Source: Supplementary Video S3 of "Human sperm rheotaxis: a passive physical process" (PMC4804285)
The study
The authors film swimming human sperm, purified from donated semen by swim-up, and track the head and flagellum by computer vision. They ask whether turning in fluid flow (rheotaxis) involves active sensing by the cell or not, using head angle, flagellar beating amplitude and beating asymmetry.

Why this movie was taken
It belongs to a check of the measurement method, in which sperm stimulated with the chemical bourgeonal are compared with unstimulated sperm. No fluorescent marker is described for this movie; it appears to be brightfield, a single panel with black side borders. The object at upper left is labelled 'injection micropipette'. The paper's brightfield videos were taken at room temperature with a 20x objective at 30 frames per second; it is not stated that this file plays at that rate. No clock or scale bar is visible in the two frames seen, and the moment of bourgeonal delivery is not stated.

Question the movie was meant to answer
How do human sperm swim and beat their flagella when exposed to bourgeonal?

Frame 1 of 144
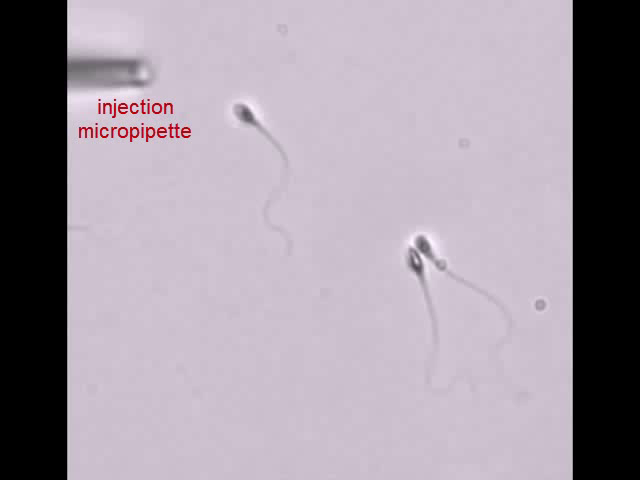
These are human sperm, cells reduced to a head carrying the DNA and acrosome, a midpiece packed with mitochondria, and a long flagellum. Dynein motors along the axoneme slide its microtubule doublets in alternation, and the resulting bends travel tailward and push the cell head-first. Calcium sets how lopsided the beat is: from other work, entry through CatSper channels in the flagellum favours larger, more asymmetric bends and turning. Bourgeonal raises sperm calcium, apparently through CatSper; direct activation of the channel has been argued, while a route through an olfactory receptor is still proposed (PMC10528052). The experiment asks whether that chemical input produces a beat change the tracking can measure.

Three whole sperm are in view, all heads pointing roughly the same way, and the tail of a fourth shows at the field's edge. The one nearest the pipette has alternating bends along its tail and a straighter stretch behind the head, as expected of a propagating wave starting at the stiffer midpiece. Two others lie with heads almost touching. A small round body beside one neck is probably a separate particle, since a similar one lies free nearby, and the narrower, bright-centred head may be rolled onto its edge. The bends suggest active beating, but one frame cannot show motion or a sustained asymmetry, nor whether bourgeonal has reached the cells.

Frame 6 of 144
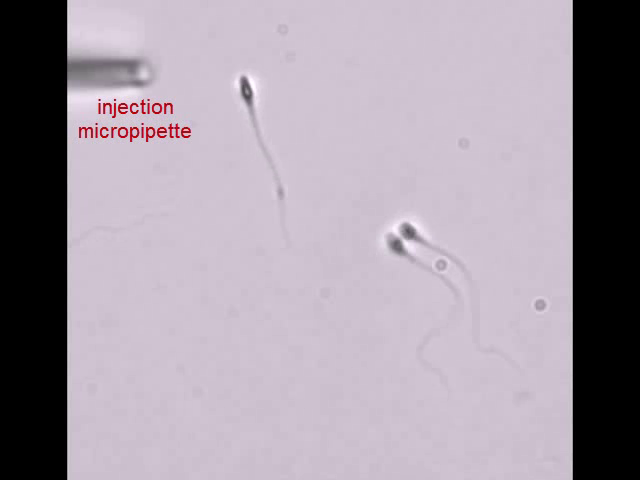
All three sperm are swimming head-first while rolling about their long axes, with no clear sign yet of a bourgeonal response. The cell nearest the pipette advances by about one head length, its head rocking from side to side as the beat pushes back on it. Its head alternates between broad and narrow with a bright centre, the flat human head turning face-on then edge-on. When it is edge-on, as now, the tail looks almost straight, with a dark spot where a bend probably points along the line of sight. So the bends may turn with the rolling cell, and this straightening need not mean weaker dynein activity.

The paired sperm also advance by about one head length; their tails swing widely and briefly cross, so they are swimming side by side, not obviously stuck together. They leave the small round particle behind, unmoved, so no bulk flow is carrying the cells and their progress is their own. The fourth sperm's tail keeps beating at the edge. Rolling means a one-sided bend in a single frame cannot establish calcium-driven asymmetry.

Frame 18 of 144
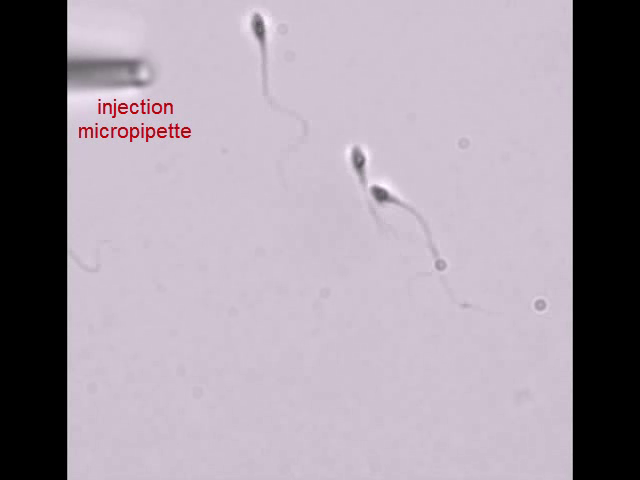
The sperm keep making forward progress, and the close pair separates because one cell outswims the other. The leader covers about four head lengths while its neighbour covers little more than two; their heads overlap briefly, then slide apart, so they were not firmly attached. The cells probably differ in the force their dyneins deliver, or in roll and depth, and contact may also have slowed the trailing one.

The cell near the pipette advances nearly three head lengths on a fairly straight path. Its tail appears straight, then strongly bent, repeatedly, as expected of a beating, rolling flagellum. A narrow, bright-centred head sometimes accompanies a bent tail, so head orientation predicts the beat plane only loosely. The beat is probably partly three-dimensional, in line with the helical beat described for free-swimming human sperm (PMC10729817). The trailing cell's marked curve behind its head is one phase of the beat, not evidence of a bourgeonal response.

The fourth sperm's flagellum goes on beating at the field's edge.

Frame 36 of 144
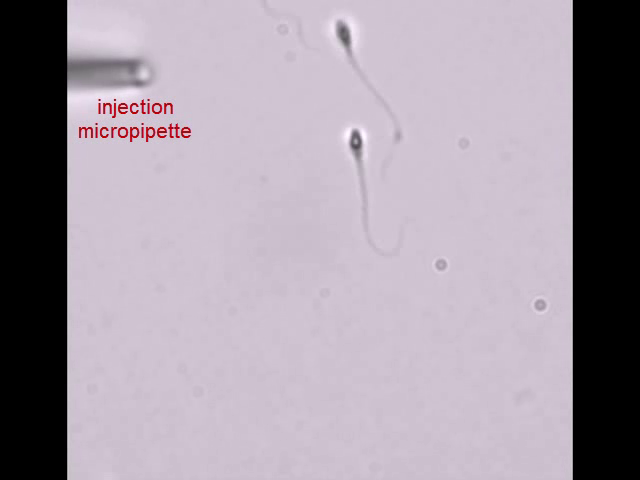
The two sperm that separated now show different swimming modes. The leader covers nearly six head lengths on a nearly straight path, while the trailing cell covers about two and a half, with its head swinging widely. The trailing flagellum curves sharply behind the head, then bends the opposite way, and that reverse bend next appears as a hook farther down, so strong bends are still travelling tailward. Its slow progress therefore does not mean weak motors: probably much of its dynein work goes into sideways motion and yaw rather than thrust. Since it stays slow after separating, earlier contact is a less likely cause.

Larger bends and head swings are what calcium entry through CatSper could produce, but this cell already bent strongly beforehand and alternates direction, so a bourgeonal response is not established. The cell nearest the pipette swims out of the field without a clear turn, leaving only its tail visible. The fourth sperm's tail fades from the edge during this interval.

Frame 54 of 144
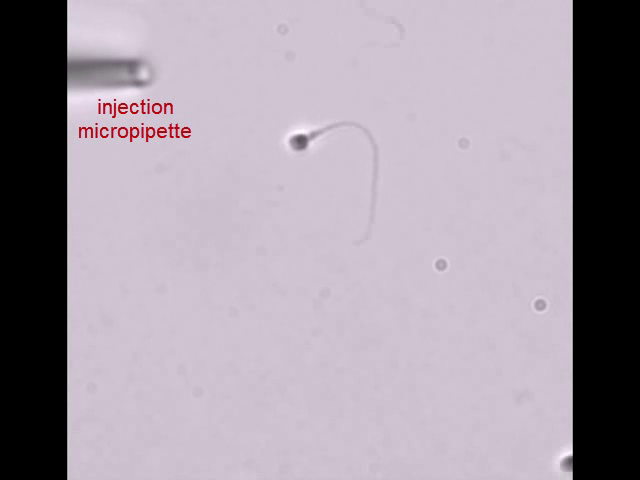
The slower sperm now passes from a wide alternating beat into a deep bend it keeps on one side, with very little forward progress, which resembles hyperactivation. At first its head swings through roughly a right angle and back while the tail behind the midpiece bends up to about 100 degrees to one side and then the other. From about frame 50 a single bend of more than 100 degrees persists, sweeping most of the tail and turning the head away from its former heading. The cell ends about two and a half head lengths away, mostly sideways toward the pipette's side, as the leader swims out of view without a clear turn. Its head still flips edge-on at intervals until about frame 49 and then stays broad, so rolling has probably lessened and the bend lies in the image plane.

In other work, calcium entry through CatSper produces such deep, less progressive bends. Bourgeonal could be responsible, but so could spontaneous switching, since this cell already swung widely; without a known delivery time, cause remains open. Another sperm's head is entering from the far side.

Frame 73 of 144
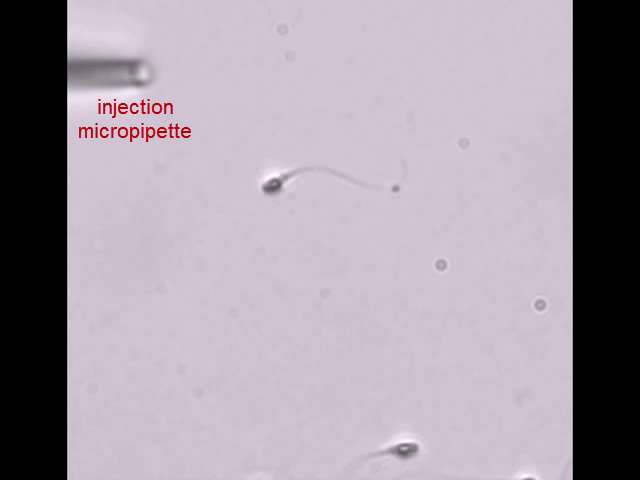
The slow sperm holds one strong bend to the same side, then releases it with a lunge. Until about frame 66 its flagellum stays hooked just behind the midpiece, deepening to nearly a half-circle in continuous view, while the broad head turns roughly a quarter-turn and hardly advances. This is a real hold, not one beat phase seen repeatedly. The fold then runs to the far tail within a frame or two, the part behind the head straightens, and the head darts forward about two head lengths. By frame 71 the curvature behind the midpiece has reversed and the heading has swung back; at the end it has returned to the first side, with a shallow tail and a dark spot where the far part probably dips through focus. The head is edge-on at the lunge and again at the end, so the cell is rolling once more.

In other work, raised flagellar calcium biases dynein activity toward one side of the axoneme, producing such turns. Bourgeonal may contribute, but spontaneous hyperactivation remains possible. The cell ends between two and three head lengths away. Meanwhile other sperm enter far from the pipette and one swims steadily forward by more than five head lengths, so this behaviour is not shared by every cell; its exposure is unknown.

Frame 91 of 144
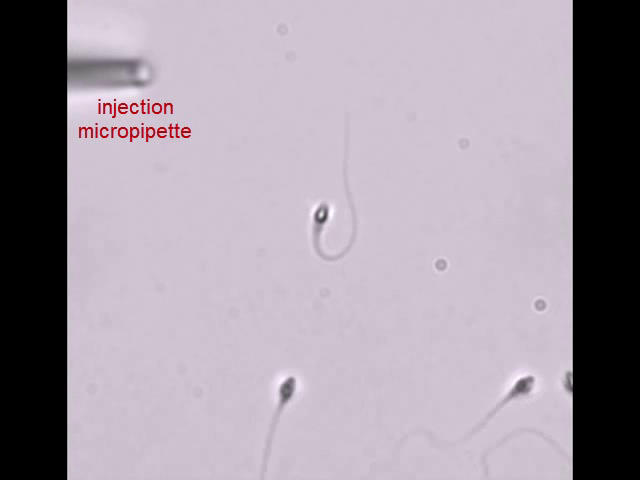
The slow sperm folds deeply to one side, lunges, then locks into an extreme bend to the other side and turns nearly on the spot. Its first fold curves the same way as the earlier hold; by frame 78 the curvature has reversed, and the flagellum then closes into a J behind the midpiece while its heading swings through roughly a half-turn until the head points back alongside its own tail. The fold deepens to slightly more than a half-circle and stays near the midpiece instead of visibly travelling tailward, with smaller shape changes farther down. One side of the axoneme therefore probably dominates for many frames, as high flagellar calcium can produce in other work. But this hold curves opposite to the previous one, so the bias either switches sides or the cell rolled over between holds; it is not a fixed asymmetry in this view. The head was broad during the earlier hold and is narrow and bright-centred now, which makes some roll likely and shows that head shape alone does not predict the bend plane.

Three other sperm swim head-first far from the pipette, with two covering several head lengths. This contrast would fit uneven bourgeonal exposure or differing cell states; the movie cannot separate them.

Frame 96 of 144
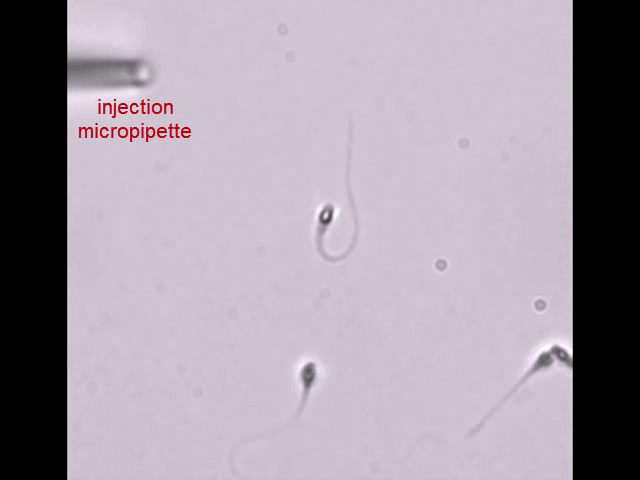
The slow sperm's flagellum is now nearly stalled in its fold, and with no large bend travelling tailward the cell neither advances nor keeps turning. The J behind the midpiece stays almost the same, a little over a half-circle, while the head sways slightly inside it and the far tail tilts to one side and comes back. Some dynein activity probably persists there, although slight drift or roll could also move it. In sea urchin sperm, very high calcium can arrest the flagellum in a cane-like curve. A similar bias may act here, but the movie measures neither calcium nor bourgeonal exposure.

Neighbouring sperm beat normally meanwhile, so whatever stalls this cell is not shared by all. The nearest rocks its head as its tail curves, straightens and curves again, gaining about one head length. Another advances about one and a half head lengths, its head coming to lie against that of a sperm at the field's edge; whether they touch or merely overlap in depth is unclear.

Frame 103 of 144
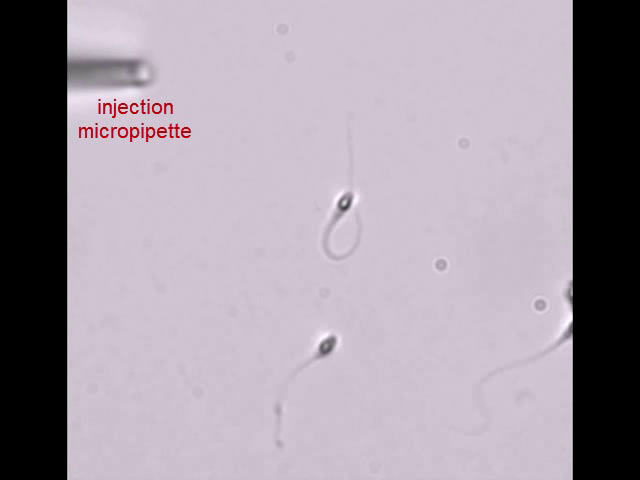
The folded sperm is not fully arrested: after a near-still start, its fold closes into a loop and the head comes to lie across its own tail. The head moves by about one head length, mostly late in the interval, while the far tail holds almost the same position. Dyneins therefore probably still drive one-sided sliding behind the midpiece, making "nearly stalled" a pause within a slow, asymmetric stroke. The fold now sits slightly farther from the head, perhaps creeping tailward, though rolling could give the same impression. High flagellar calcium remains a plausible driver, but neither calcium nor bourgeonal exposure is measured.

The nearest neighbour swings its head to one side, back, then out again, while its tail passes from curved to straight and bends through focus. It gains a little over one head length, an ordinary rolling beat. The two sperm whose heads met draw apart at the field's edge, so they were not firmly attached.

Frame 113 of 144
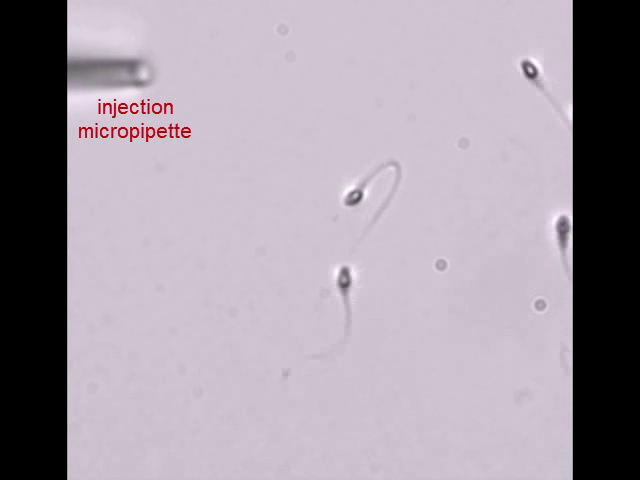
The folded sperm breaks out of its apparent stall: it sends the loop down its flagellum, lunges forward between two and three head lengths, then folds to the other side. As the loop reaches the far tail, the part behind the head straightens, and a kink of opposite curvature appears just ahead of the loop. Seeing both curvatures together makes a real switch in dynein bias more likely than a rolled view of the same bend. The head then swings back through well over a right angle. The cell therefore holds deep bends, first to one side and then to the other, between rapid reversals, which is closer to a very slow, deep alternating beat of the hyperactivated kind than to calcium arrest.

The new fold, again about a half-circle, lingers while slowly shifting away from the head. Bourgeonal-driven calcium entry remains possible but unproven. The nearest neighbour meanwhile rocks and advances about three head lengths, and other sperm swim in from the far edge, so progressive beating persists around it.

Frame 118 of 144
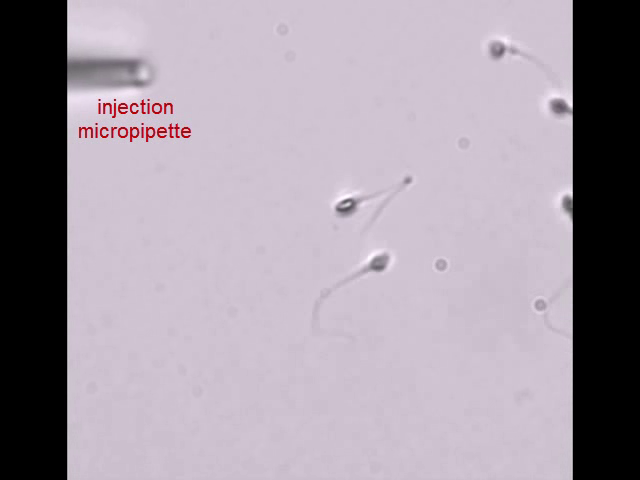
The folded sperm holds its deep bend and turns little, another pause between its reversals. Its head shifts by only about half a head length, while the fold sits somewhat farther down the tail, consistent with a slow bend still creeping tailward. The smooth U then becomes a sharp V with a dark spot at its tip, so the bend's apex is probably seen nearly end-on as the fold tilts out of the image plane. The head stays narrow and bright-centred, so the flagellum may twist relative to the head instead of the whole cell rolling. This change is not good evidence for a stronger dynein bias.

The nearest neighbour now swings its head widely to one side, back, then out again, while its tail straightens and hooks; it gains less than two head lengths. That softens my contrast with an "ordinary" beat, but such brief swings do not establish hyperactivation or a bourgeonal response. Farther away, one sperm rolls and advances about one and a half head lengths, with another entering behind it.

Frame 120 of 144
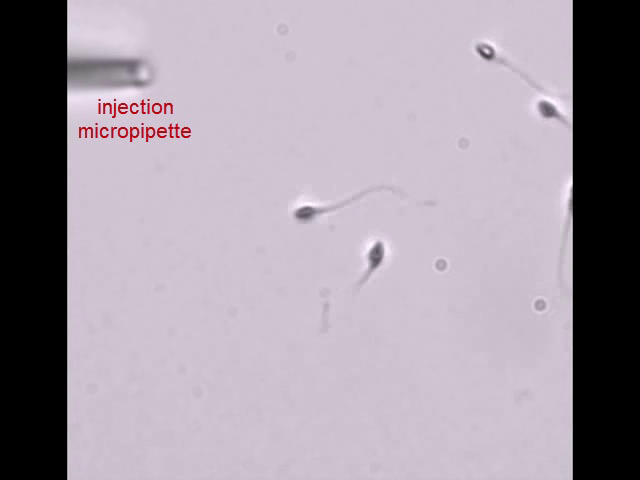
The folded sperm releases its deep bend and lunges forward. First the V's tip moves farther from the head and its two arms cross; by the next view the tail has opened into a shallow S, and the head has gained over one head length, nearly two for the interval. The fold has therefore probably run down the tail and been shed near its end, turning stored one-sided bending into thrust. The crossed arms and the faint gap near the tail tip fit a bend leaving the image plane. The opening falls between consecutive frames, so its route is unseen.

This is the third long hold followed by a release, after those that ended near frames 66 and 105, and each hold has curved opposite to the one before. That supports episodic hyperactivation over calcium arrest, with dyneins still able to switch sides. Its heading barely changes, unlike the earlier reversal, so release need not produce a turn. Whether bourgeonal or spontaneous calcium changes set the episodes remains open.

Its neighbour moves forward, then swings its head back sharply as its mid-tail fades out of focus, an out-of-plane stroke with little net progress. Two distant sperm rock and roll normally.

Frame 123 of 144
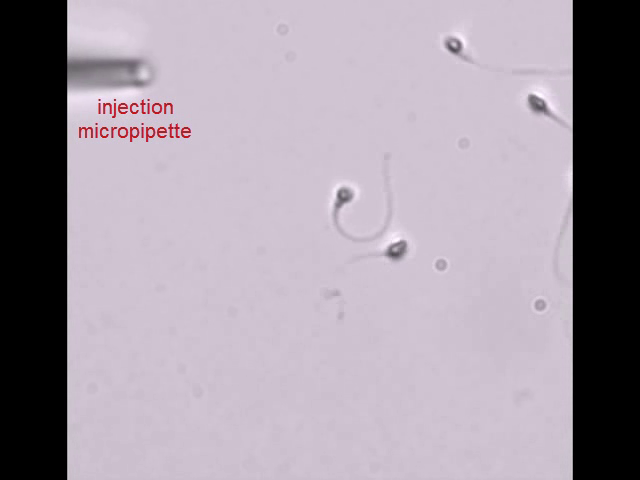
The folded sperm follows its release straight away with a new deep bend to one side, and this time it turns. The slight curve behind its midpiece grows into a wide U, while the opposite arch shifts to a hook near the tail tip and is gone by the end, leaving the tip straight. So one bend runs off the tail as its opposite builds near the head, with dynein activity probably switching sides of the axoneme. The head swings through well over a right angle and is displaced by more than one head length, losing the lunge's forward gain. This refines my last note: release need not turn the cell, but the next bend does. In the middle step every cell stays unchanged, so it is probably a repeated frame, not a pause.

Its neighbour swings its head outward, gaining under one head length, as its tail straightens, hooks and leaves focus. A distant sperm advances about one and a half head lengths. Deep, alternating bends again suggest hyperactivation, with bourgeonal's role unproven.

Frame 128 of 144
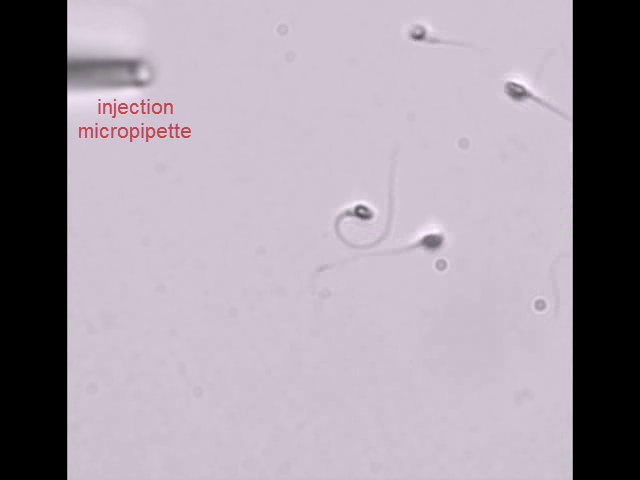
The folded sperm has not released its new bend. It keeps curling the same way, turning its head inward by nearly a right angle until it points toward its own far tail. The U tightens mainly behind the midpiece while the far tail stays mostly extended, so the head moves only about one head length. Dyneins probably continue one-sided sliding there instead of quickly passing the bend tailward. This resembles the earlier slow fold before its release, supporting a repeated hold phase within hyperactivation, though neither calcium nor bourgeonal exposure is measured.

The neighbour swings its head outward, then sharply back, its head blurring as it leaves focus and its tail overlapping the folded cell's. It ends about one and a half head lengths ahead, its tail nearly straight with a hook near the end. The folded tail shifts slightly during the overlap, perhaps dragged by the neighbour's flow, but neither cell stalls and contact is unproven. Two distant sperm roll and swim one to two head lengths.

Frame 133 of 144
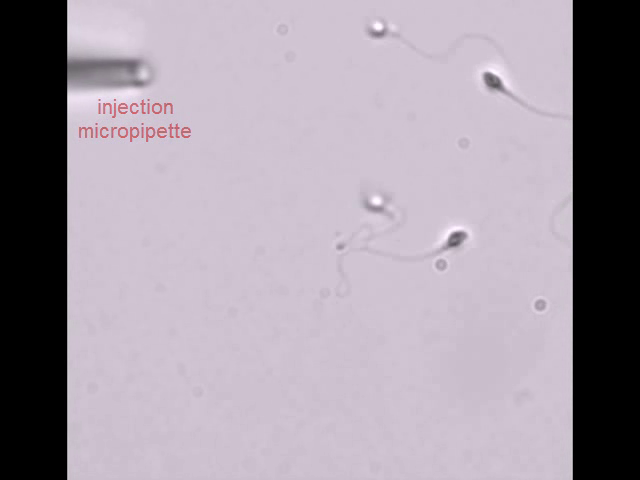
The folded sperm releases its fourth long bend and turns the other way, this time while tilting out of the focal plane. The curl first tightens behind the midpiece to nearly a full circle, until the head meets its own far tail. Then the fold opens abruptly: the head blurs, its heading swings back through roughly a half-turn, and the head ends less than one head length from where the interval began. The curvature behind the midpiece is now opposite, so dyneins on the other side of the axoneme may have taken over. However, the strong tilt means rolling could give the same reversal.

Slow folding followed by fast release again fits episodic hyperactivation, perhaps supported by raised flagellar calcium; bourgeonal's role remains unproven. The neighbour's flagellum overlaps the cell as it opens, so contact or flow may have helped, although earlier releases needed no such overlap.

The neighbour swings its head through nearly a right angle and back, bends deeply behind its own midpiece, and gains only about one head length. The two distant sperm advance one to two head lengths, the leader's tail alternating between S-shaped and nearly straight as it rolls.

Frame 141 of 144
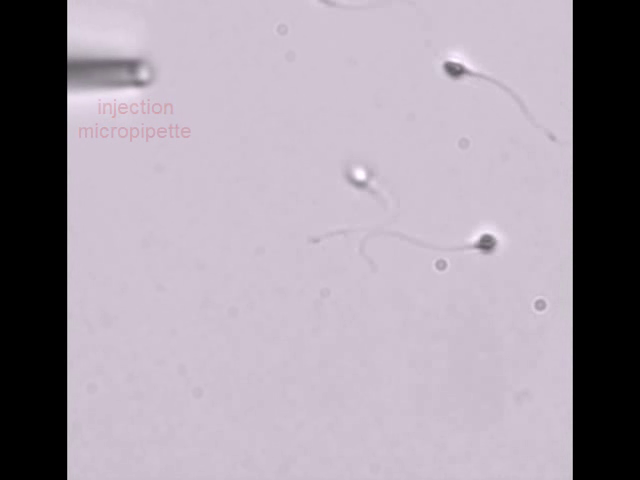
The folded sperm now alternates deep bends in quick succession, completing a full side-to-side cycle without the long holds seen before. The curl behind its midpiece passes tailward, leaving that region straight as the head lunges about two head lengths. The curvature then reverses into a wide U, swinging the heading back through roughly a half-turn and cancelling most of that gain. This second fold tightens to a hairpin and quickly gives way to the original side, leaving a net gain of about one and a half head lengths. Dynein activity is probably switching sides of the axoneme repeatedly, so prolonged holding is variable rather than a fixed phase of this cell's hyperactivated-like beat. The hairpin opens just after its tail is seen clear of the neighbour's, weakening my suggestion that contact helps release.

The neighbour rocks widely but gains a similar distance. The distant leader exits without a clear turn, and its follower advances about two head lengths. Cell state or uneven bourgeonal exposure could explain this contrast.

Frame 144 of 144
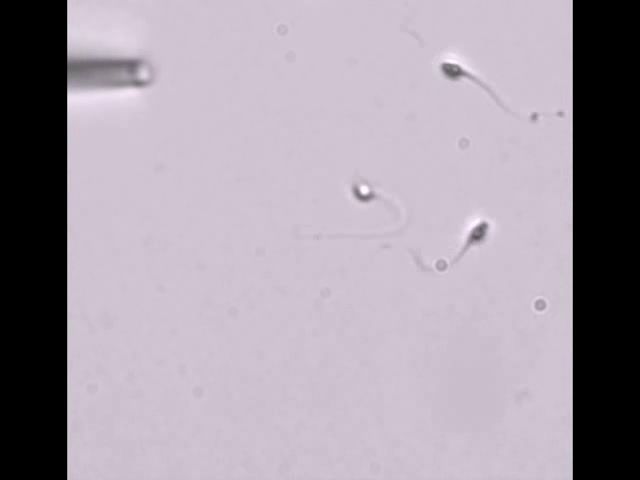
The folded sperm ends with a wide U behind its midpiece and a straight far tail. Its head shifts about one head length, mostly sideways, then barely moves while the U persists, so one-sided dynein sliding again gives little progress. That last comparison is too brief to call a renewed hold.

Its neighbour straightens its tail, then bends it again as parts leave focus; its head turns by roughly 50 degrees with under one head length of displacement. Since about frame 128 this neighbour has bent more deeply behind its midpiece and gained ground at roughly half its former rate, so it may be drifting toward the same style. The distant follower rocks without net gain, and its tail's dark spots suggest out-of-plane bends. The leader's tail still beats at the edge after its head has left.

Overall, one cell shows sustained, hyperactivation-like bending that alternates sides, among more progressive sperm. Bourgeonal-driven calcium entry could explain this, but its early wide bends, the differences among cells and the unknown delivery time mean spontaneous switching is not excluded.

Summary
Human sperm swim by dynein-driven sliding of axonemal doublets, which makes bends that travel down the flagellum. From other work, calcium entering through CatSper makes those bends deeper and more one-sided.

Early on (frames 1–18), the sperm swim head-first while rocking and rolling. A close pair then separates, and by frame 36 the trailing cell bends strongly with wide head swings while the leader swims nearly straight. From about frame 50 the slow cell stops alternating quickly and holds deep bends, each opposite to the one before: about frames 50–66, 78–105, 108–119 and 121–130, with a brief full alternation between the first two. Within a hold the flagellum folds through half a circle or more while the head stays nearly in place or turns; the fold then runs off the tail within a frame or two and the cell lunges or turns. By frame 141 it alternates sides without long holds, and at frame 144 it is bent into a U. From frame 54 to 144 it ends only about three and a half head lengths away. Most other sperm keep moving forward, though the nearest neighbour bends more deeply and slows to about half its earlier progress after frame 128.

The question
The movie shows two swimming styles near a bourgeonal pipette: most sperm progress with rocking, rolling beats (frames 6–36 and 73–141), while one makes very deep bends, turns sharply and gains little ground (frames 50–144, clearest at 60, 91, 103, 113 and 128). The bend behind the midpiece is typically about 25–45 degrees in the progressive cells but 100 degrees or more in this cell's holds, and nearly a full circle at frame 130. That resembles hyperactivation, and it is what flagellar calcium entry could produce.

The paper's supplement calls this hyperactivated motility of stimulated sperm. It reports beating asymmetry swinging beyond ±30 degrees in bourgeonal-stimulated sperm against ±5 degrees in control and rheotaxis-turning sperm. Its companion calcium movie shows the heads of stimulated sperm brightening, about twofold on average, and the sperm turning in flow in its first movie keep shallower, travelling bends.

This movie alone does not show that bourgeonal caused the change. The delivery time and each cell's exposure are unknown, calcium is not measured here, the slow cell already bent strongly by frame 18, and there are no unstimulated cells in the same field.

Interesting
First, the deeply bending cell folds slowly, holds, then releases quickly, and successive long holds lie on opposite sides (frames 50–66, 78–105, 108–119, 121–130). So what looks like a locked asymmetry at frame 91 is one side of a very slow, irregular alternation. I am fairly sure of the pattern in this one cell and unsure of the cause. Each hold lasts about 10–30 frames, under a second if the file plays near 30 frames per second (every fifth frame repeats the one before). Calcium oscillations in free-swimming human sperm run at about one per minute (PMC8812456), too slow to pace each hold. Calcium more likely sets the deep-bending state while dynein switching and axoneme mechanics time the reversals; a calcium-mobilising drug also deepens bends and slows the beat in adhered human sperm (PMC4448887). High-speed calcium imaging, with and without CatSper inhibition, would test it.

Second, neighbouring sperm behave very differently. They could differ in capacitation, CatSper activity or bourgeonal exposure. The nearest neighbour's late deepening of its beat hints that cells may switch at different times, but the number of cells is small. A dye mixed with the bourgeonal, calcium imaging and vehicle-only controls would separate these.

Third, head orientation often fails to predict the bend plane: the head is broad in the frame 50–66 hold and edge-on in the frame 83–105 hold. Dark tail spots suggest bends leaving focus (frames 103 and 144). The beat is probably partly three-dimensional or the tail may twist relative to the head, so rolling could make one bias appear on either side and distort planar asymmetry measurements. I am moderately sure; fast multi-plane or holographic imaging could test it.

